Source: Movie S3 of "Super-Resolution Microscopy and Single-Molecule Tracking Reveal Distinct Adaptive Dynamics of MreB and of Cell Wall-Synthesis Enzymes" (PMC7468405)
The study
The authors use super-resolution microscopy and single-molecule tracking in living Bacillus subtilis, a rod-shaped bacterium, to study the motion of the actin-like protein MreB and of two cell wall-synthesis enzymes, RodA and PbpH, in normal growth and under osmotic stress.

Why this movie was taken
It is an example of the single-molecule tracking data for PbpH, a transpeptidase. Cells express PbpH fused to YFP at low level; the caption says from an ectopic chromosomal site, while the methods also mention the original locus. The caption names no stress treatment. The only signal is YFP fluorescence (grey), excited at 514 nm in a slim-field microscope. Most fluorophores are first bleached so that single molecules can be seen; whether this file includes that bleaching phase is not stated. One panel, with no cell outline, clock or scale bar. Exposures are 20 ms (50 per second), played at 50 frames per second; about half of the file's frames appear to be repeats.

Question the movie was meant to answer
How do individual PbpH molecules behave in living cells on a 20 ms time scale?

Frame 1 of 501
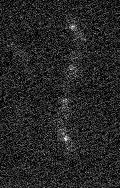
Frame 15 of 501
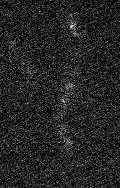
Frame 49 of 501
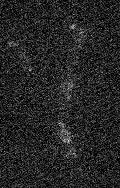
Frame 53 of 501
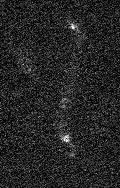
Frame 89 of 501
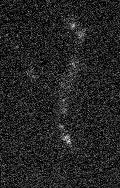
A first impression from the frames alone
One PbpH site stays filled for the whole movie at about single-spot brightness, longer than one YFP should last. Seen: the same compact spot is there in almost every sampled frame (1, 53, 129, 201, 229, 301, 355, 419, 501). The notes measured about 97% occupancy, a longest gap near 80 ms (frames 316-319), drift of little more than a tenth of a cell width, and brightness like the short single stops. Established, as cited in the notes: YFP half-life is about 1.2 s in comparable work, and active Rod complexes move tens of nm per second. Inference: the site probably outlives its occupant and is refilled quickly by successive PbpH molecules, with room for about one labelled molecule at a time. That would be a slot with fast exchange rather than a growing cluster. The lack of drift argues against an enzyme carried by an advancing Rod complex, so a paused complex, a future division site or another immobile anchor is more likely. Alternatives are an unusually long-lived fluorophore, several molecules bleaching in turn, or a fixed autofluorescent particle. The one-exposure dropouts make a steady particle less likely.

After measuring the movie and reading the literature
A long-lasting wall-enzyme spot in one cell
In one Bacillus cell, a near-stationary spot of the wall-building enzyme PbpH glows for almost the whole 10-second movie, but it is brighter than a typical single molecule, and the movie cannot show whether fresh molecules refill it or the same few stay and blink.

The claim that matters, refilling of a site by successive molecules, could not be tested: it needs bleach-recovery, a photostable label and unlabelled cells, and none exists here. What follows concerns one spot in one cell of one PbpH movie.

PbpH is a transpeptidase that cross-links new wall in the B. subtilis elongation machinery. The first reader noticed a PbpH-YFP spot that never seems to leave and proposed a single slot, quickly refilled.

The spot is real. It exceeds noise in 493 of 501 distinct frames, with no dim run beyond two exposures, and the field does not drift. The next steadiest site is lit 77% of the time.

Measurement changes the description. The spot is brighter than short stops (143 against 78), including 5 of 5 in the same cell, and wider than 4 of 5 other sites. Its centre moves slowly in x more than any of ten injected fixed emitters; in y it does not clearly exceed them. I infer more than one emitter in a small patch. Against this, two fixed positions were not favoured, and a few stops at the other bright site are as bright.

The lifetime argument is weaker than it looked. With a 1.2 s half-life and no recovery, the cells should go dark. Instead signal elsewhere fades over about 51 s, and detections stay level. Either dark fluorophores return or bleaching is slow, so a 10 s spot needs no special refilling.

Brightness flickers over about 70 ms. Simulated random exchange of typical molecules leaves the site dark 18% of the time with twice the observed spread; two mostly-on emitters, or three to five dimmer ones, fit. A three-level fit beats one, two or four levels, with no level near zero. That speaks against one full-or-empty slot. Blinking residents and exchange in a nearly full site remain indistinguishable; a ring test for departing molecules found nothing but was uncalibrated.

A steady autofluorescent particle is unlikely, since the signal briefly reaches zero. The anchor is unknown. In the MreB movie six sites are lit 68-82% of the time; none reaches 98%.

The source reports static PbpH and infers exchange, but its tracking would discard or split so long a spot. E. coli PBP2 stays bound at least 30 s, and B. subtilis MreB complexes pause for a median of 27 s. A paused or anchored small cluster is therefore the ordinary reading.

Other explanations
1. One-occupant slot with fast refilling (the reader's idea), about 10%. For: flicker near 70 ms with returns after dark frames. Against: too bright; one emitter with the observed on-fraction gives spread 22, not 41; a two-level fit is worse than three and its levels are 91 and 148, not 0 and 120. The surrounding cell shows no gain when the spot dims (ring correlations about 0.1 at all lags), a weak test without a positive control. Position changes slightly more across dim runs (0.72 against 0.59 px): mildly for exchange, but dim frames locate less well.

2. Multi-place site with real exchange, about 20%. For: sustained brightness with a steady pool; the source's 2.4 s PbpH trajectory time. Not separable from blinking here.

3. One unusually long-lived YFP, about 5%. Against: brightness, width, x wander, levels.

4. Steady autofluorescent particle, about 3%. Against: amplitude near zero in a few frames and variance far above noise. A flickering particle is not excluded.

5. Fusion aggregate, about 2%. Induction is low (0.01% xylose); no control shown.

Excluded as causes: repeated frames, drift, saturation (0.004% of pixels).

An advancing Rod complex is disfavoured: a few nm/s against 38 nm/s, though motion round the cell's side is foreshortened and pixel size is assumed.

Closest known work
Nearest: PMC7089770 (passages opened). E. coli PBP2, the homologous transpeptidase, binds an immobile component other than MreB, switches between immobile and moving, and stays bound at least 30 s on average. Same: long immobile binding. Differs: species, and it supports long stays rather than fast refilling.

PMC11208587 (passages opened): B. subtilis MreB complexes are paused about 19% of the time, median 27 s. Same: stationary sites over 10 s. Differs: labels MreB, not PbpH.

PMC11940910 (passages opened): same-lab tracking of Pbp2a, Pbp3, Pbp4 and Pbp4a; Pbp4a dwell about 0.3 s; dwell times called underestimates because YFP half-life is about 1.2 s. PbpH not tracked.

PMC7468405 (source, read): static PbpH and inferred exchange.

PMC5078992 (passages opened): E. coli PBP1A has mobile and immobile molecules.

PMC10994842 (abstract only): septal PBP2B moves processively as one population.

Left as new: only one example of a PbpH site lit 98% of 10 s with sub-Poisson steadiness. Refilling, the new part of the claim, is untested.

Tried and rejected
- Repeated frames: none. A weak every-11-frames background noise correlation (about 0.09) does not match the spot's dynamics.
- Stage drift: 0.05 px or less.
- Steady particle: rejected.
- Two fixed sub-positions: not favoured.
- Wander as a fitting artefact: injected fixed emitters reject this in x (10 of 10) but not in y.
- Threshold or cell-to-cell brightness bias: comparison within the same cell still has 5 of 5 stops dimmer, but threshold bias remains.
- Discrete steps: three overlapping levels preferred, not clean quanta.
- Spot against surroundings as a sign of exchange: no anti-correlation, uncalibrated.
- Constriction: undecided, because the spot's light biases width even in 57 dim frames.
- YFP dark-state literature: checks gave no open paper on point, so blinking rests on established knowledge.

